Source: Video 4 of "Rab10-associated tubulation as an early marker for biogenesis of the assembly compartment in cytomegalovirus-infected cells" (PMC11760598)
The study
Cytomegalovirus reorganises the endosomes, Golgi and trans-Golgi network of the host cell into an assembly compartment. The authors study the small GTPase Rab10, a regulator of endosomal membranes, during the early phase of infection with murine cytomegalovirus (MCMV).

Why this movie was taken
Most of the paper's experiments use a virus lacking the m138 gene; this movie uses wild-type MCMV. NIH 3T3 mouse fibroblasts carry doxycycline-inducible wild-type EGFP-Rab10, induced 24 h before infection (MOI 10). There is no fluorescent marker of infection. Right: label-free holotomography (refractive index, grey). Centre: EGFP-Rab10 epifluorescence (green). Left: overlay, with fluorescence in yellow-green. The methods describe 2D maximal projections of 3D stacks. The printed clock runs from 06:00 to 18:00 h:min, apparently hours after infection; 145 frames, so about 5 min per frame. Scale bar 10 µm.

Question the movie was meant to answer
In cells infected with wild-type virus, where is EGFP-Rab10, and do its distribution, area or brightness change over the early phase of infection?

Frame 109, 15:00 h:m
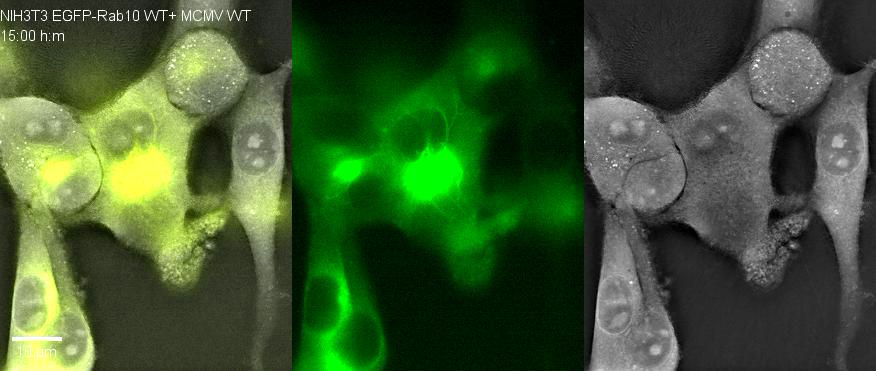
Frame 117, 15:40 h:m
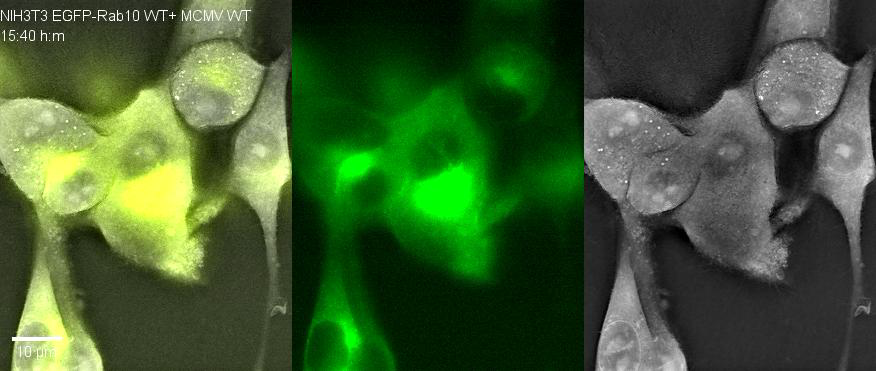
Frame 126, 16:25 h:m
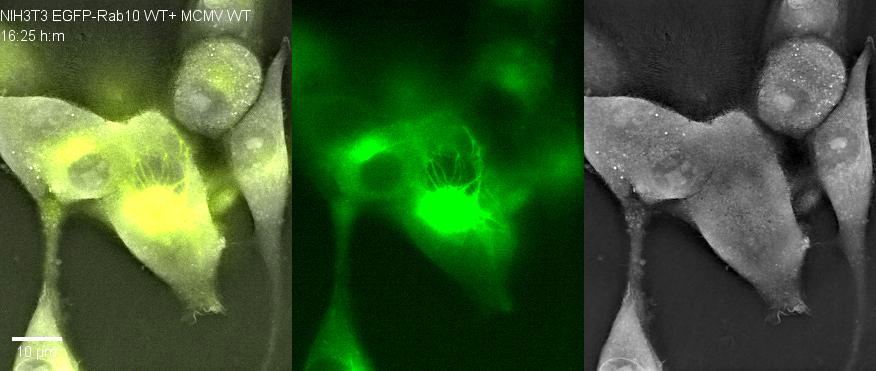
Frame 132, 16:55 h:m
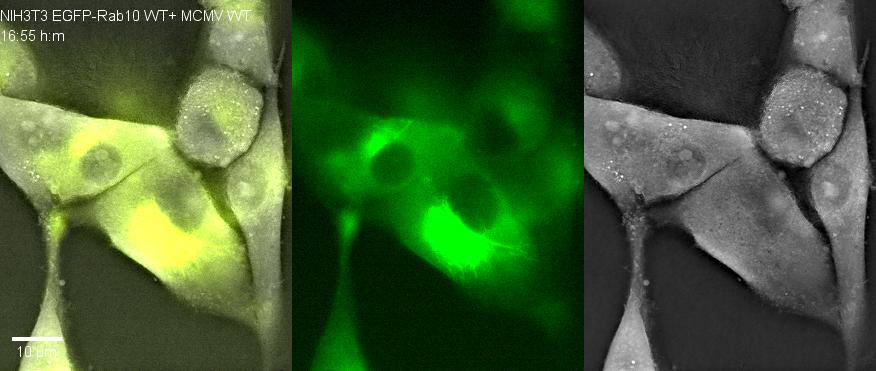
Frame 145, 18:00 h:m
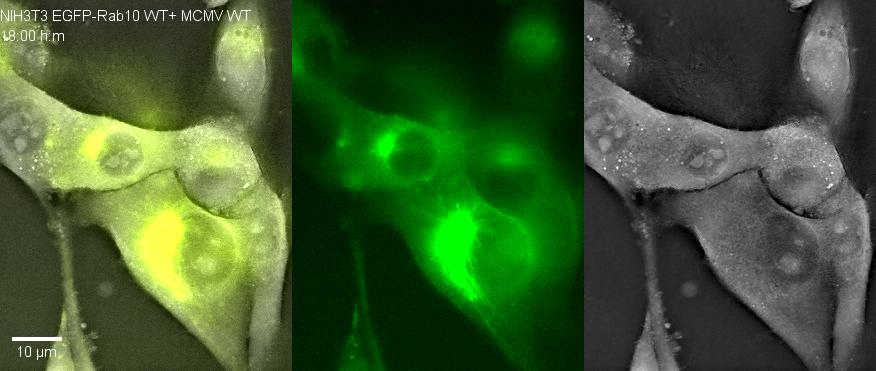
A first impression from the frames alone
Rab10 tubules form a cage around the nucleus just before the nucleus moves past the Rab10 mass. Seen: a thick strand runs up the nuclear flank at 15:15, a fan of branching tubules covers the nuclear outline at 15:55-16:25, and loops encircle much of the nucleus at 16:35. The nucleus then advances about 12 µm by 16:55 and about as far again by 18:00, overtaking the mass, with tubules again across the nucleus at 17:15 and a partial collar near 17:30. Known: in migrating cells a microtubule cage around the nucleus can help move it. Inference: the Rab10 tubules may report such a cage, or the membranes may be tethered to the nuclear envelope, so that they reorganise with nuclear translocation. The notes treat the fan and the nuclear movement separately.

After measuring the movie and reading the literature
Membrane tubules fan over nucleus while it moves
In one cell exposed to mouse cytomegalovirus, thin Rab10-marked membrane tubes spread over the image of the nucleus for about 45 minutes while the nucleus was already moving and speeding up; this happened once, other tubule bursts in the same cell were not followed by such a large shift, and whether the tubes play any part in the movement is untested.

What cannot be tested comes first. There is no microtubule, LINC or nuclear-envelope marker, no 3D view, no uninfected movie and no mark of infection in this cell, so cause and mechanism are open. The one available timing test is borderline and rests on a single episode.

What is seen: a large fibroblast builds a bright, saturated Rab10 mass beside its nucleus. From 11:00 the mass sends out thin tubules that come and go within tens of minutes. Between 15:55 and 16:40 they fan across the nuclear outline and loop along its edge. In 8 of 10 frames they cover 6-25% of a disk on the nuclear centre; no other frame from 58 to 145 passes 5%. This is signal, not noise.

The nucleus moves too: 12.3 µm from 15:55 to 16:55 and 11.0 µm more by 18:00. The mass moves 8.7 and 2.1 µm, so much of the first step is shared with the cell's advance. Centres were placed by hand, and the mass probably hides part of the nucleus early on, so the shift may be overstated. At 16:55 the nucleus was still 6.4 µm behind the mass along the cell axis; it slides to the flank and is slightly ahead only near the end.

Does the fan foretell the movement? It is not cleanly first: the nucleus moved 8.1 µm during the fan and 9.0 µm in the next 40 minutes. By eye there are five episodes with tubules at or over the nuclear edge, and only one was followed by a shift above the 90th percentile. After detrending, the correlation at a 20-minute lead is 0.28 against a chance limit of 0.25; the 10- and 30-minute leads are within chance, and without this episode it is 0.05-0.19. Tubules leave the nuclear disk while the nucleus moves fastest, which does not suit a lasting tether.

None of the three other movies shows such a fan in the frames viewed, though virus or Rab10 form, cell shape and scaling differ.

The simplest account is that tubules follow microtubules converging near the mass, and the nucleus lies in their path as the cell repolarises. Rab10 tubules move on microtubules, and Rab10 recruits KIF13 motors. A pulling array remains possible: HCMV's assembly compartment organises microtubules that turn the nucleus through Nesprin-2 and dynein.

The paper uses this movie only to confirm accumulation; the fan and shift were not found in the text, figures or legends examined. What remains is one attractive live example of Rab10 tubulation, with an unproven link to nuclear movement.

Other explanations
1. Tubules report a microtubule array that pulls the nucleus through LINC/dynein (about 12%). For: peak speed comes at the end of the fan; HCMV is reported to turn the nucleus this way (commentary); detrended correlation at a 20-min lead is 0.28 against a chance limit of 0.25. Against: 7 lags tried; 10 min 0.13 and 30 min 0.24 are within chance (limits 0.25 and 0.26); without frames 110-134 rho is 0.05-0.19; no consistent lead in frames 70-111; 1 of 5 episodes; nucleus already moving during the fan.
2. Membranes tethered to the nuclear envelope (about 5%). For: loops follow the nuclear edge at 126-128. Against: tubules leave the nuclear disk by 130 while speed is at its peak (0.32 µm/min, frames 128-130).
3. Visibility or hidden nucleus as the main cause (about 10%): the dark nucleus gives better contrast, local focus may change, and the mass covers part of the nucleus, so both fan and shift could be partly apparent. For: epifluorescence haze, visible nuclear patch grows; focus at the nucleus was not measured by itself. Against: long tubules also show over cytoplasm at 70-80; the nucleus is dark without tubules at 131-134; global sharpness is unrelated.
4. Noise or spliced frames: rejected.

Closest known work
Nearest opened: PMC8546703 (commentary), summarising Procter 2018 and 2020: the HCMV assembly compartment organises microtubules that act through LINC, Nesprin-2 and dynein to rotate the nucleus. Same: assembly compartment beside a moving nucleus. Differs: HCMV, rotation, microtubules. Left as new: only the live sight, in one cell, of Rab10 tubules fanning across the nuclear image while the nucleus shifts. The primary papers PMC5896778 and PMC7644666 could not be opened, so they may show more. PMC8203412 (opened): Rab10 tubules move along microtubules toward the perinuclear Golgi in macrophages; other origin, no nuclear movement in the passages read. PMC9081326 (opened): review, Rab10 recruits KIF13A/B to recycling tubules. PMC11445146 (opened, passages): same group, SNX27-dependent Rab10 tubulation in MCMV, fixed cells in the passages read. PMC11853475 (opened, passages): same group's review; no fan found. PMC11310688 (abstract only): Nesprin-2 and motors in neuronal nuclear migration. None of the nine searches returned a report of Rab10 tubules over a moving nucleus.

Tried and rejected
Repeated frames and global focus: no support. Raw lag correlation 0.44 beat circular shifts, but shared trends explain much of it: rho is also 0.24-0.40 at negative lags of 20-40 min, detrending leaves 0.28 at one of 7 lags, and removing the single episode leaves 0.05-0.19; not used as evidence. Ridge score for comparing movies: fired on mask edges and granularity in the controls and peaked at frame 6 in the main movie; failed its positive control and discarded. The 24-px disk detector misses edge tubules visible by eye at 61-62, 73, 106-112 and 135-136, so 'no other frame' applies to dense cover of the nuclear centre only. Overtaking by 16:55: rejected. Microtubule-cage search: no direct match.

